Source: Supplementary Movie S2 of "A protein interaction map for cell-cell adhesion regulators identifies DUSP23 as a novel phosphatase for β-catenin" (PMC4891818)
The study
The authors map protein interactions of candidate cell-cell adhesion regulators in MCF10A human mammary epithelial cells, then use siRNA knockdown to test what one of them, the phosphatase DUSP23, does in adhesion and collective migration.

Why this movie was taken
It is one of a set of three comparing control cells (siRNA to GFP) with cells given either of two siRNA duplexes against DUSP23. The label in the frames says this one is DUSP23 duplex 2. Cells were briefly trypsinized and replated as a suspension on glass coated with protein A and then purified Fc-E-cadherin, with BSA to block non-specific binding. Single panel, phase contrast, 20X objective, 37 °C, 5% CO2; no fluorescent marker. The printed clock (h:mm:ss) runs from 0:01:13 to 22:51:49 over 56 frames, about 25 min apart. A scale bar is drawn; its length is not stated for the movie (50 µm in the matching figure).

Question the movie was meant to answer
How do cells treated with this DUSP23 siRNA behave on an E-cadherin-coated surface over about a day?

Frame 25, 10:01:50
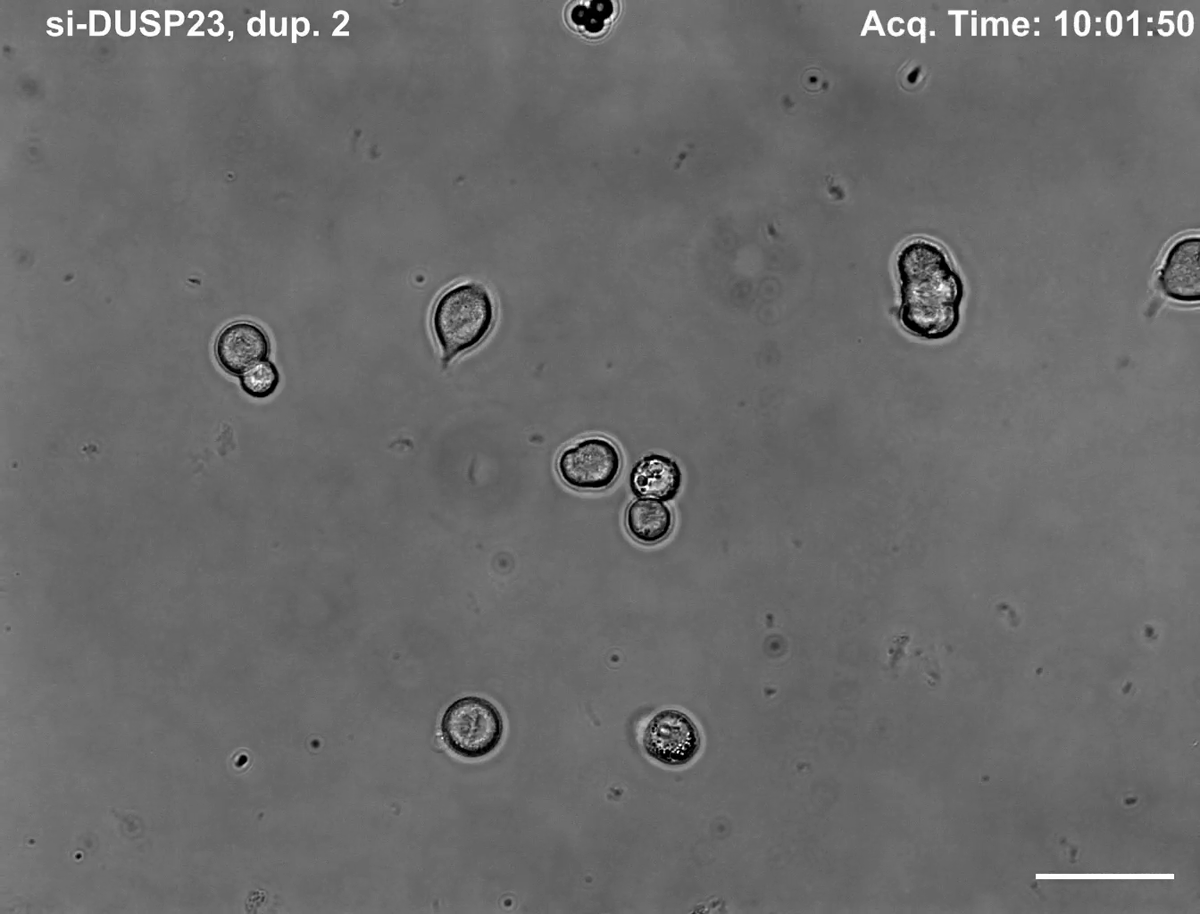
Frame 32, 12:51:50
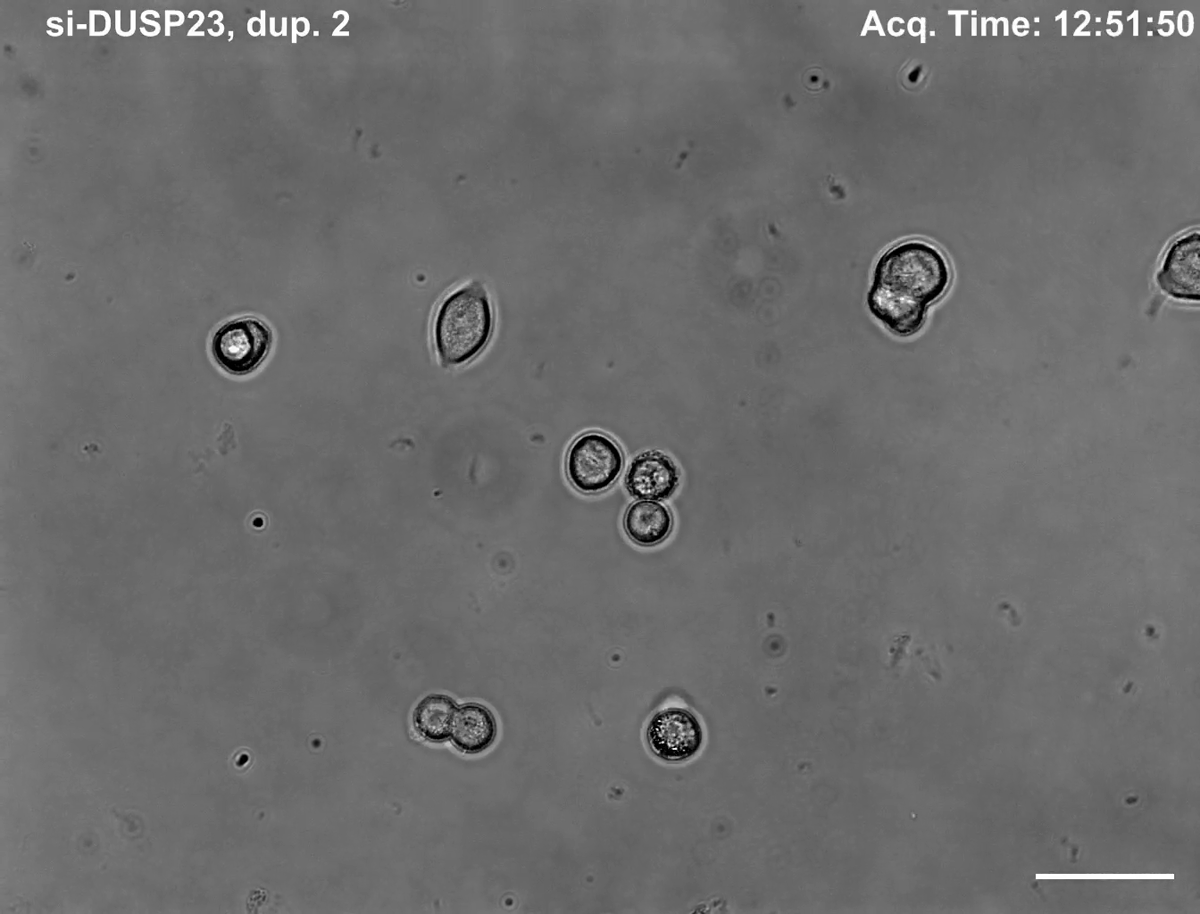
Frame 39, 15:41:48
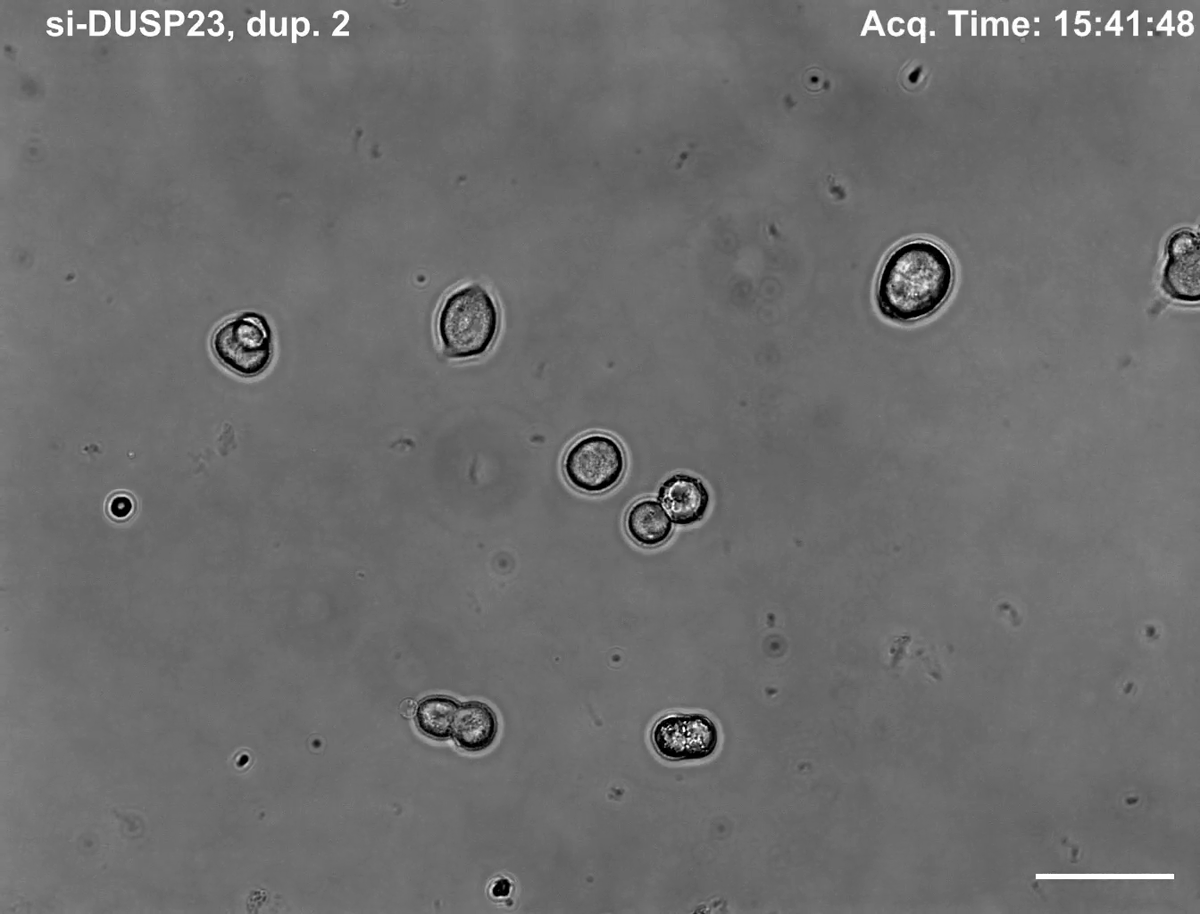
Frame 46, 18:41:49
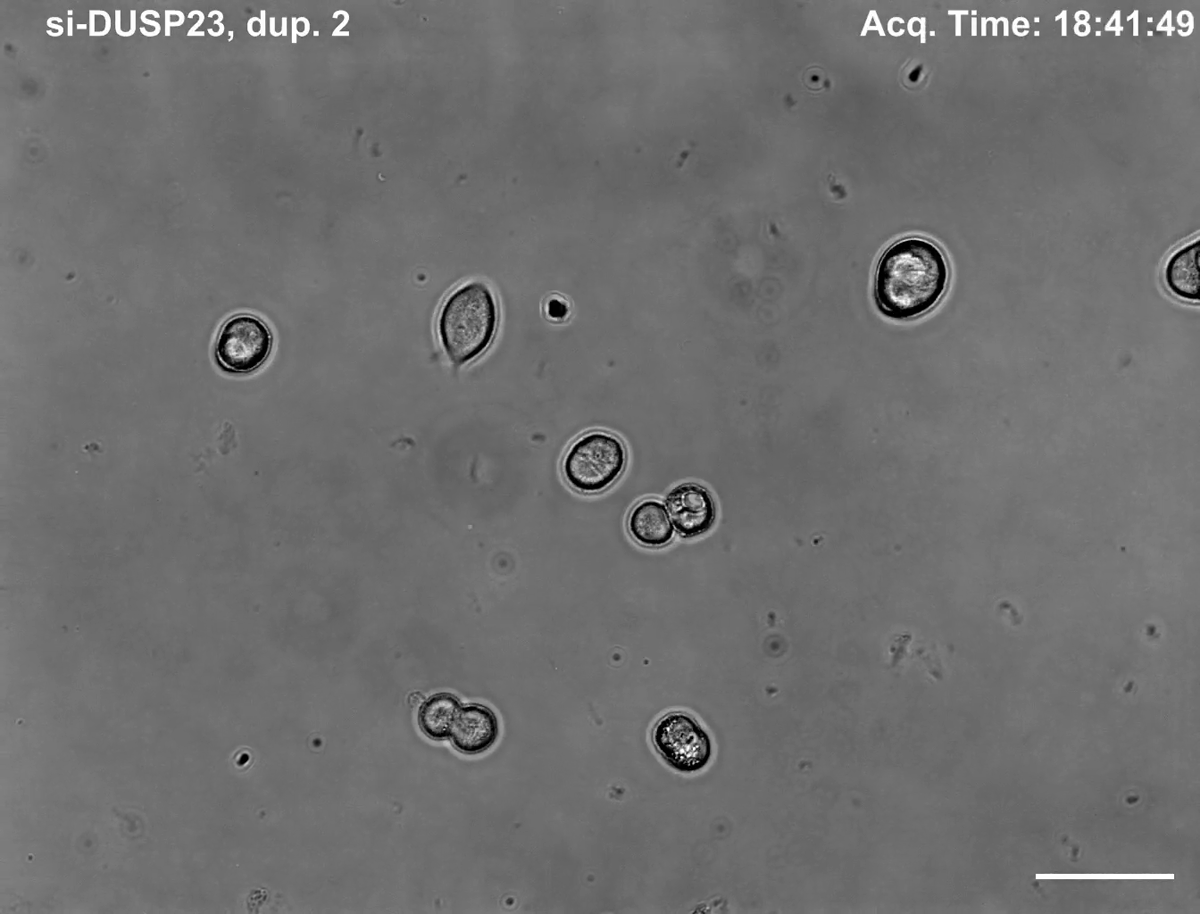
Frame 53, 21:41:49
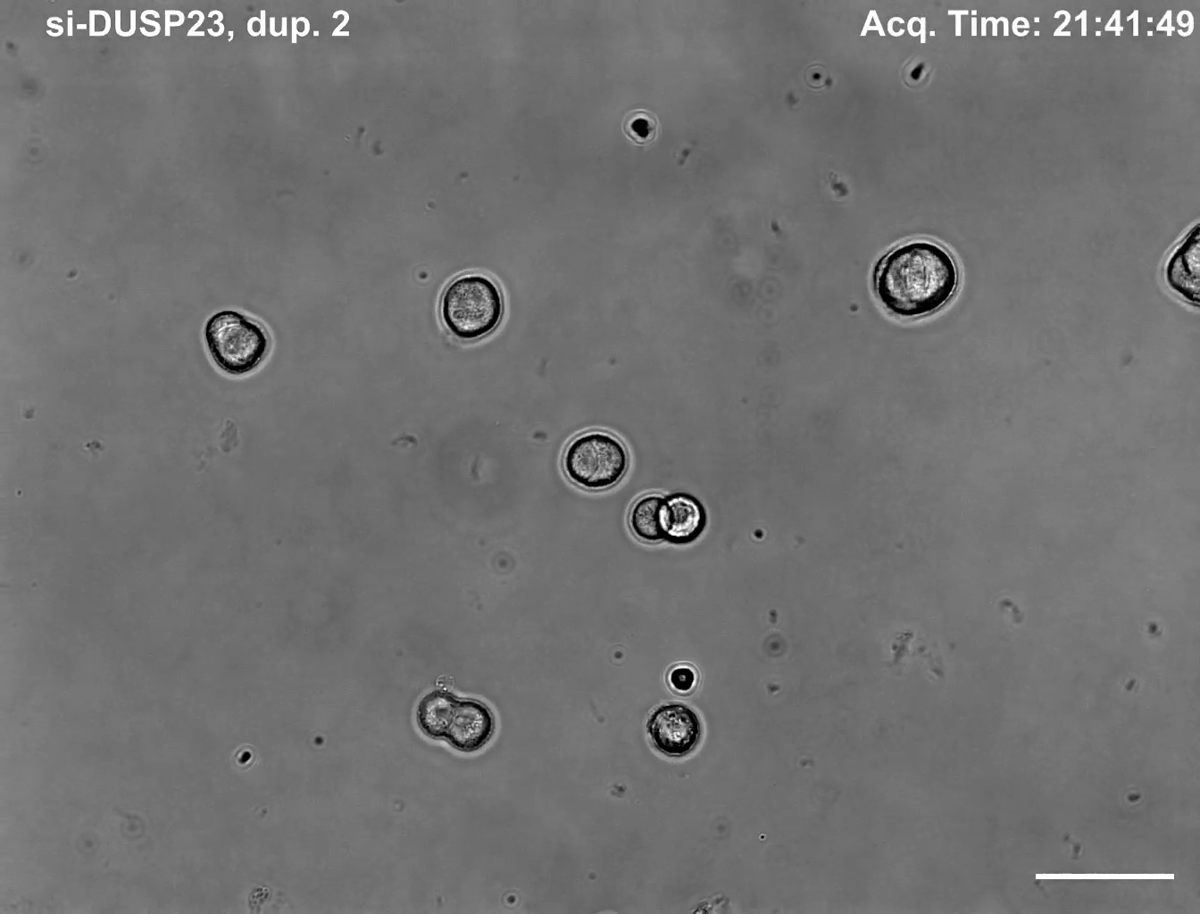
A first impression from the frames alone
Daughters merge into a seamless body: compaction, or failed cytokinesis?. Frames: the chain's upper end cell becomes two equal bodies, then a bilobed body by about frames 24-25, and a near sphere by frame 32. The lower right pair follows the same course, from two lobes to an ovoid and then a sphere by frame 51. Each final body is roughly the size of one parent cell. The notes read this as cadherin compaction. Established knowledge: in several non-transformed cell types, cytokinesis depends on adhesion, and weakly attached cells can fail abscission and regress the furrow. Inference: some of these 'compacted doublets' could be single binucleate cells. The lower left pair, which keeps a waist and shows a straight seam at frame 56, would be a completed division. This would change the reading of strong cell-cell cohesion and may make division products on this surface polyploid. The faint seam noted late in the chain's doublet argues against it there.

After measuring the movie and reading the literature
Sister cells flatten together; division failure not shown
Loosely attached breast cells divide and their daughters then press into one rounded body; in 8 of 12 divisions followed, including one of the two flagged here, a line between two cells can still be seen by eye, while the other flagged pair cannot be decided because no membrane or DNA was labelled.

Whether division failed cannot be settled from these files: that needs a membrane label, a DNA label and a test that loosens cadherin contacts, and none exists here. What can be checked is whether the merged bodies are seamless, and whether the same happens elsewhere.

The shape change is real in both flagged pairs. The upper cell of the chain splits at frame 20, draws into an ovoid by 24, re-lobes at 26-28 and is nearly round from 32. The lower right cell splits at 36, is ovoid through the forties and circular from 51.

The upper pair is not seamless. A line across its middle returns in many frames to 55. Measured against the opposite direction, the line wins in 21 of 25 frames, against 101 of 211 frames of undivided cells. It is best read as two cells pressed together.

The lower right pair is undecided. No seam is seen, the test gives 7 of 19 frames, and grainy cytoplasm would hide one. Its final size equals a sphere holding the volume of both daughters, which fits one cell or a tightly packed pair and argues against a simple end-on view.

Across the three movies I followed 12 divisions. By eye, 8 show a seam after drawing together (upper, lower left, five in duplex 1, one control). Three show none: lower right, one control, one duplex 1. One control cell divides three ways and shows only partial lines. The eye count was not blind. The measurement clearly supports 4 of 11 tested, a fifth weakly, and misses three pairs with visible seams, so it cannot be used to argue that a seam is absent. One duplex 1 pair looks like a seamless ball for frames 40-48 and then shows a straight seam at 50: one case, but enough to show that a seamless ball need not be one cell. Since control cells do it too, it is not a knockdown effect.

The best explanation is that sisters widen their contact and round up together on a surface they hardly spread on. Cadherin as the cause is untested. Furrow regression is unlikely for the upper pair (about 6%) and possible for the lower right (about 28%). Whether the bridge was cut is not visible in any pair.

The source paper reports attachment and spreading only; Figure 5a shows these bodies without comment. PMC3741384, opened, already describes unseparated daughters pressing together in suspension and some becoming binucleate on re-attachment. Only the cell type and surface differ, so I score this as known and of low interest.

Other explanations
(a) Furrow regression to one binucleate cell: for, lower right never shows a seam, and its final area equals a single full-volume sphere; against, duplex 1 E did nearly the same and then showed a seam. Upper about 6%, lower right about 28%. (b) Abscission stalled with the neck kept under a tight contact: for, PMC3741384 reports this in detached cells; an intact bridge and a finished cut look alike here, so it cannot be excluded for any pair. It overlaps with the best explanation; 30-40%. (c) One daughter engulfed by the other: for, rounded weakly attached epithelial cells, and ring-within-ring views in E and c2; against, stacking gives the same view and E opened into side-by-side halves. About 8% for lower right. (d) Pair turning end-on explains the final circle: for, area falls about 11% from ovoid to circle at 50-52, and E changes size the same way in reverse; against, the final area (about 2010 px) is far above one lobe at frame 36 (about 1244 px) and matches a full sphere, so it cannot be the whole story. (e) Imaging artefact: about 1%; gradual, and present in three movies.

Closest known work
Nearest: PMC3741384 (opened). It states that in cell lines other than GD25 the unseparated daughters in suspension rapidly make close contact and appear as an elongated structure in which the midbody is hard to judge; about 19% become binucleate on re-attachment against 9% of controls. Same: appearance and ambiguity. Differs: mouse GD25 cells in suspension, not MCF10A on E-cadherin. Left as new: only the substrate and cell type, and no new mechanism. PMC6702736 (opened): in detached fibroblasts septin at the bridge suppresses furrow regression; some cells become binucleate after re-adhesion; its introduction says the late block also occurs in epithelial cells. PMC10729819 (opened): sparse MCF-10A with poor cell-cell adhesion complete mitosis in about 50% against 94%; adherent cultures. PMC5505699 (opened): mitotic entosis in 16HBE cells, one video with daughters engulfing each other. PMC5058720, PMC4571092, PMC11090133: search results only, not opened.

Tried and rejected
Checks and the third panel of 11 were mis-aimed crops; a check gave no output. A free-angle line score did not separate seamed pairs from undivided cells (c1 6.30 after, 6.08 before division) and was dropped. The aligned midline test misses pairs A, B and E whose seams are visible, and one undivided granular set (lower right before division) gave 14 of 22, ratio 1.36, p=0.009, so a negative for lower right is uninformative and a positive is not infallible. Division of the outline into lobes worked for lower right at frame 36 but not at 37; the upper pair at 20 and c1 and B were not used for volume. Before frame 32 the upper pair mostly joined its neighbours, so no parent-to-product ratio is given. Seam reading was unblinded.

